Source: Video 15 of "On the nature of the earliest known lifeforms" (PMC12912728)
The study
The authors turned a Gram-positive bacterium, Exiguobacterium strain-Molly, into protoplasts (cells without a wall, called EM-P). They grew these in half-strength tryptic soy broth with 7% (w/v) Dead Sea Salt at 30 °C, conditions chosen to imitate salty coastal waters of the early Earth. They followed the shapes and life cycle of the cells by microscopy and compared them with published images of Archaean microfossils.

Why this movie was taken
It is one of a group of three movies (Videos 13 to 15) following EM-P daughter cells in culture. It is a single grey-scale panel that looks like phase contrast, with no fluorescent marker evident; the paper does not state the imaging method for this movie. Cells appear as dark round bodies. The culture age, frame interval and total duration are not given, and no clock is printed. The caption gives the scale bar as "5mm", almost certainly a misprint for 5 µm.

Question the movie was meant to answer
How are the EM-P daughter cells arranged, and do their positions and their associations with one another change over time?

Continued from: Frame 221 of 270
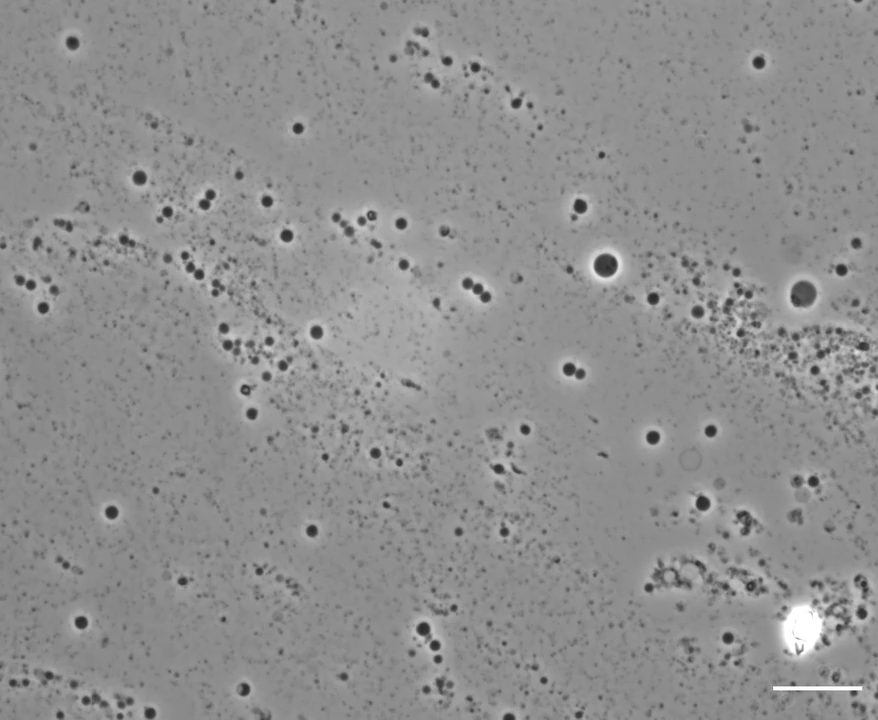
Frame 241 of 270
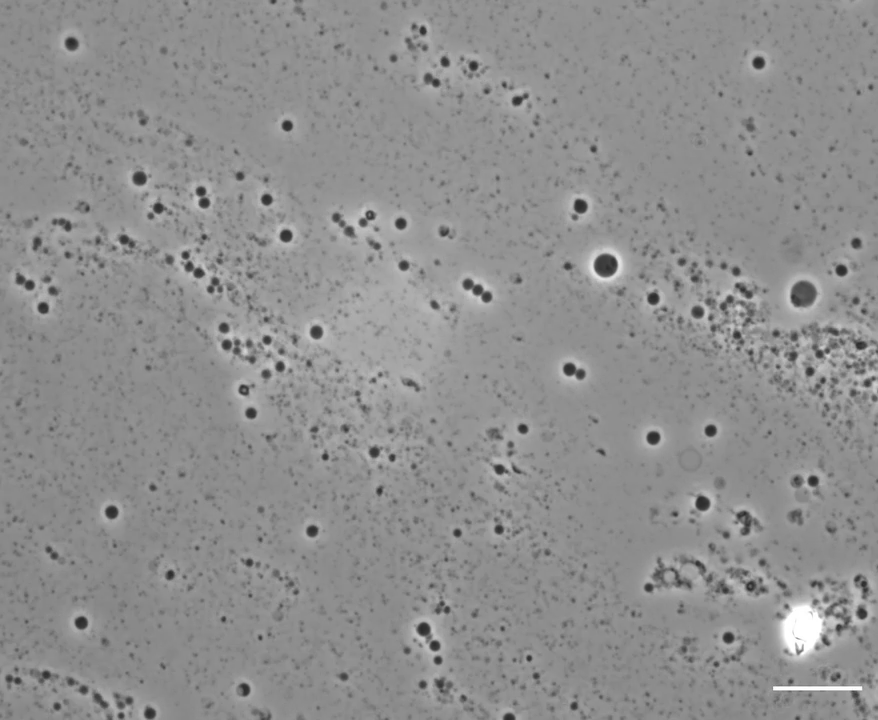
Slow flow now rolls one touching daughter around its partner, showing what sort of contact holds the pair above the curved file. The lower member stays almost fixed while the upper one swings about 45° around it, moving roughly 0.5 µm (taking the bar as 5 µm) at nearly constant centre-to-centre distance. The pair is therefore not travelling as the rigid unit I described last time. Adhesion between fluid membranes, or a flexible remnant, could act as this pivot, though a current could also sweep an unattached neighbour past.

The daughter beside it moves about 0.5 µm with its small companion still close and little further turning, which makes an actual bond more plausible. Its last step coincides with a larger jump, about 0.45 µm, of the free single above. Granules across the field also jitter more in that step, so a longer gap between images may explain both jumps as well as a surge of medium would.

Near the lower left, a single and the small pair drift about 0.8 µm. The row of three and largest spheres hold, and no daughter visibly grows, divides or fuses.

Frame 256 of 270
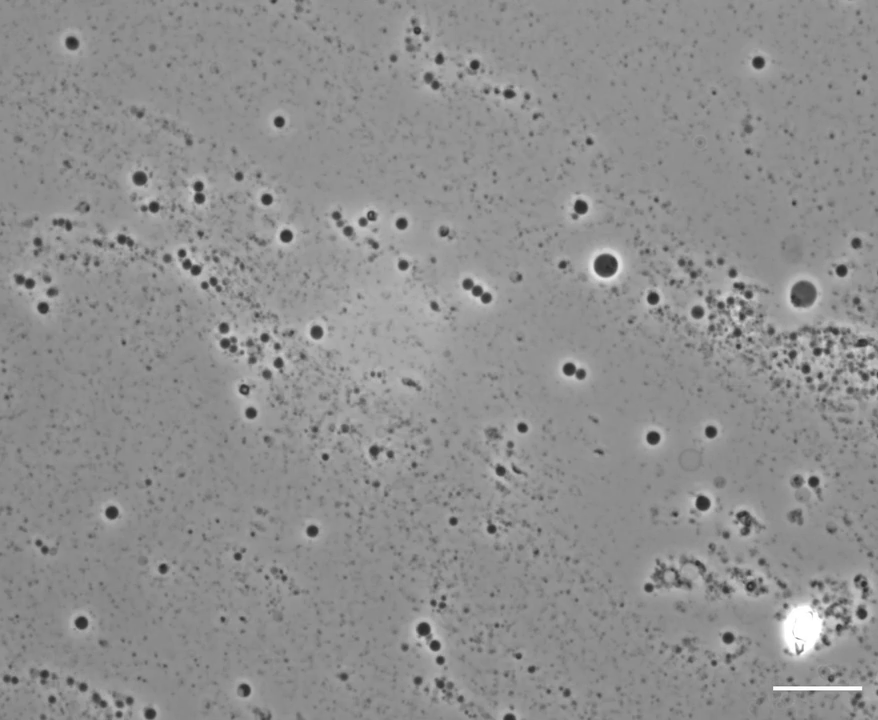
The loose daughters keep drifting, and the two close associations above the curved file survive it by turning. A small companion swings roughly 40° around the rim of its daughter while the daughter itself shifts only 0.2–0.3 µm (taking the bar as 5 µm), and their centre-to-centre distance stays close to 0.6 µm. Having also turned earlier without leaving, it probably has a mobile contact, such as adhesion between fluid membranes or a flexible remnant.

The neighbouring touching pair moves about 0.35 µm, now with both members travelling and only a slight turn, so the lower cell was not a permanent pivot. Much of this motion falls in the single step after frame 251, when the free single above and one in the lower culture also take large steps. Granules jitter more in that step too, so it may be a longer gap between images rather than a surge of medium; passive transport explains it either way.

In the curved file, one small daughter slips about 0.4 µm while the touching pair above it moves only about 0.2 µm, so contacts there remain local. The largest spheres stay fixed, and no daughter visibly grows, divides or fuses.

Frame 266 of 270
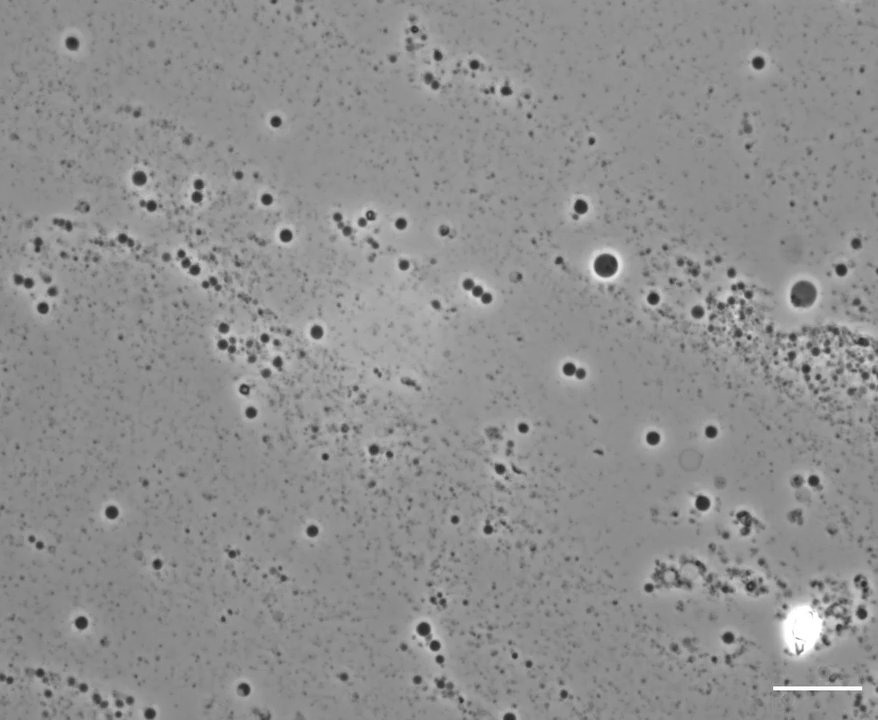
Passive drift is now bringing daughters together as well as pulling them apart. Toward the lower left, a small free body moves about 0.8 µm (taking the bar as 5 µm) toward a stationary one, halving their spacing from about 1.1 to 0.6 µm. Some close pairs in this culture can therefore arise by encounter, without a recent division, although overlap at different depths would look similar.

Nearby, a single and the small pair drift about 0.4 µm in fairly even steps, and the pair keeps its spacing, still fitting a slack link or a shared current. The tiny body that left the bright-rimmed sphere moves another 0.3 µm away, further against a lasting bond there. The two associations above the curved file shift only 0.1–0.2 µm and persist.

The largest spheres, row of three and big-small pair stay fixed. No daughter visibly grows, divides or fuses, so rearrangement remains physical rather than reproductive.

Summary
EM-P daughters are membrane-bound spheres of very uneven size, as expected when division lacks a wall and a reliable septum. Over frames 1–266 their sizes hardly changed, and no growth, budding, division or fusion was evident. Physical forces did the rearranging. Anchored cells, including both largest spheres, the row of three and the big-small pair, stayed in place, while loose cells drifted in a common direction, probably in slow medium flow. Taking the bar as 5 µm, one lower-left single travelled about 9 µm and one upper single about 4 µm, the latter with a long pause (61–146) as if briefly stuck. Larger shared steps (31–36, 186–191, 236–241, 251–256) coincide with stronger granule jitter, so they probably reflect longer gaps between images at least in part.

Contacts behaved differently under this drift. A tiny body crept around the bright-rimmed sphere, then left (161–201), and a pale body did the same at another anchored cell (146–221). A pair at the left margin stretched, showed a thin strand, and closed up again (121–161). The touching pair above the curved file turned and travelled but stayed together (201–266). One daughter left the curved file with a small companion, while other file members closed up. The dense band repacked, as a soft, loosely adhering mat would.

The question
Partly answered. The daughters are arranged as singles, pairs, short rows, a loose curved file and dense bands (frame 1). Positions change for loose cells but barely for anchored ones (compare 1, 76, 146, 221 and 266). Some associations persist while moving: the lower-left small pair, whose spacing stays within about 0.4–0.8 µm over some 8 µm of travel, and the turning pair above the file. Others end, as at the bright-rimmed sphere, or form by approach (241–266). The curved file is therefore not one rigid chain, and it lacks the long membrane threads that are plain in the companion Video 13. The movie cannot show how the daughters arose, because no birth is seen, and apart from the left-margin strand (141–156) it gives little direct evidence of tethers. Each image is held for five frames and no time scale is given, so rates are unknown.

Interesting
1. Three neighbours in the curved file closed up into a row: one gap shrank from about 1.2 to 0.6 µm (frames 1–266) without division. At the top of the field a drifting daughter also approached an existing row, its gap falling from about 5 to 2.3 µm. Some "chains" may assemble by drift, which matters when reading microfossil chains as reproduction. The approaches are fairly certain, their cause is not. Test: mix two differently labelled populations and look for mixed rows.

2. The left-margin pair stretched from about 0.55 to 0.75 µm; then the trailing cell followed and the spacing recovered while a thin strand was visible. This could be an elastic membrane tether, as joins daughters in wall-less *Listeria* [PMC5123018] and in strings of this strain [PMC10963365]; moderate confidence, as optical overlap may mimic a strand. Test: apply controlled flow with a membrane dye, or pull the cells apart with optical tweezers.

3. The two largest spheres differ in optical density. The paler one carries a persistent dense rim body, and the bright-rimmed one holds two darker patches throughout. Some small cells also keep bright centres. These may reflect diluted cytoplasm, internal daughters, vesicles or vacuoles; low confidence, since focus and overlap also matter. Test: confocal z-stacks with membrane, DNA and viability dyes, followed long enough to see release.

